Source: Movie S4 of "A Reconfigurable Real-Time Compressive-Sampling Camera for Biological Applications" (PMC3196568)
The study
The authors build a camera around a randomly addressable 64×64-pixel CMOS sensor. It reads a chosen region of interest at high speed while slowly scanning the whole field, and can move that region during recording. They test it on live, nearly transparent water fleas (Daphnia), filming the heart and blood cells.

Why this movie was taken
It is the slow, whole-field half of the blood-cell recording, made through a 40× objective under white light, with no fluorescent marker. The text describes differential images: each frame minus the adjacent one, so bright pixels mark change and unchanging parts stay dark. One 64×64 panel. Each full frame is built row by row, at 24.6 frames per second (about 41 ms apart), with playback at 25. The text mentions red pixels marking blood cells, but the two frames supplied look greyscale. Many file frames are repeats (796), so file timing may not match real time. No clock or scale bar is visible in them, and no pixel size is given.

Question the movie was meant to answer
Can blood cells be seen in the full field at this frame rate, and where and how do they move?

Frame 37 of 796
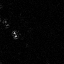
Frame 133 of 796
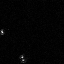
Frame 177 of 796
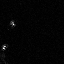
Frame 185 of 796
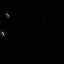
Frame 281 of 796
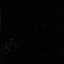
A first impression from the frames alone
A slow hemocyte advances in small bursts about every third image, a possible trace of the heartbeat. By earlier notes this cell alternates long and short steps, and its difference signal dims about every third distinct image. Its mean pace rises only about a quarter. The earlier summary says the companion high-speed recording, matched by position, shows about eight rises and falls for the same cell. Daphnia hearts beat several times a second, so pulsed hemolymph flow is a plausible cause. Without trustworthy timestamps, the repeat could also be aliasing of a different rate, tumbling of a non-round cell, or a pattern of dropped images.

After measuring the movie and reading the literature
Blood cell surges with the heartbeat, already published
One water-flea blood cell moves forward in small surges about four and a half times a second, which fits pumping by the heart, and the authors already plotted this and said so.

What is missing comes first: the heart and this cell were never filmed together, and nothing alters the heart rate, so the cause is not tested. What is seen is one cell, in two simultaneous recordings, moving forward in surges. The authors published it.

In the slow movie the cell climbs the lane from frame 141 to 193 with interleaved long and short steps, fading mostly every third decoded frame. Steps and brightness peak near 4.4 Hz; against shuffled data p is 0.03-0.04, modest for 27 points.

Timing, the first reader's main worry, can be settled. Fitting this track to the high-speed one with the frame interval left free gives 0.0408 s per file frame, as the paper states, and Figure 15's frames 1 to 36 line up with file frames 149 to 184. The decoded stills skip every other file frame, so three of them span about a quarter of a second.

The high-speed data rule out aliasing and dropped frames. Speed along the path rises and falls at about 4.5 Hz, brightness with it (r = 0.74), and both halves agree at 4.57 and 4.36 Hz. The proposed refutation, smooth movement with only brightness oscillating, fails. Still, about seven cycles is short: the speed peak is borderline against one red-noise model (p = 0.049) and not significant against another (p = 0.55).

Generalisation is not supported. Only 1 of 8 other slow-movie tracks has a similar brightness peak, though each is very short. One second cell in the high-speed movie brightens in phase, but for only some 2.4 cycles, and its speed could not be tracked cleanly.

The heart, filmed separately, beats at 5.4-5.5 Hz by my measurement and about 5 Hz by the authors'. The cell's 4.5 Hz is near but not equal. Heart-driven flow remains the best explanation, at about 80%; limb or gut movement, or irregular surging, is not excluded.

Figure 17 plots cell position from both movies and says the high-speed data show "the pulsing of the blood cell that occurs with each heart beat". The nearest later paper opened, PMC7552287, tracks single hemocytes and measures heart rate in water fleas, reporting summary velocities in the passages read. What remains here is a frequency, a timing check, and the caveat that the match to the heartbeat was stated without a simultaneous heart recording. Interest is low.

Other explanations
Aliasing of another rate: under 2%; S5 at 314 Hz gives the same frequency.
Dropped or repeated frames: under 2%; S4 maps linearly onto S5 at the stated rate and no decoded neighbours are identical.
Display scaling: under 3%; background does not share a dominant rhythm and the ratio keeps it.
Tumbling as main cause: about 4%; displacement itself pulses. It could add brightness detail.
Irregular, non-periodic surging that looks rhythmic over 7 cycles: about 5%; for it, the velocity null (p = 0.55); against it, matching frequency in both halves and in brightness.
Limb or gut movement driving flow: about 6%; not filmed, not excluded.
ROI latency (about 40 ms): wrong time scale, and absent from S4.

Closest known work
PMC3196568 (source, opened): same recording, same pulsing, same heartbeat reading; no spectrum in the passages and figures read. PMC7552287 (opened in passages): single-hemocyte tracking in water fleas next to the heart, with maximal, mean and minimal velocities (D. magna maximum 2780, mean 959.9 um/s) and heart rate; the passages read give summary speeds, not one cell's stepping linked to beats. PMC10036482 (not opened, search result only): hemolymph particle tracking in grasshopper wings. Left as new: only a frequency, a timing check and a caveat.

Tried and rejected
Left-edge tissue as an in-movie heart reference: no clear 4-5.5 Hz line. Whole-lane spectrum: peaks at 1.4-2.1 Hz (both). Other S4 cells: step peaks scattered from 2.26 to 6.1 Hz; without the focal cell the stacked brightness peak falls to 1.5 Hz and the step stack is 4.8 Hz, so the earlier stacked 4.40 Hz was the focal cell. These tracks last only 9-12 points, so absence is weak evidence. Second cell's speed: 5.93 Hz, tracker jumped. Normalised two-cell correlation failed (NaN); 54 of 172 frames had no measurable background. Across-path motion peaks at 3.3 Hz, and speed has a secondary 3.28 Hz peak. First S5 tracker jumped at 0.41, 0.82 and 1.8 s and was replaced.

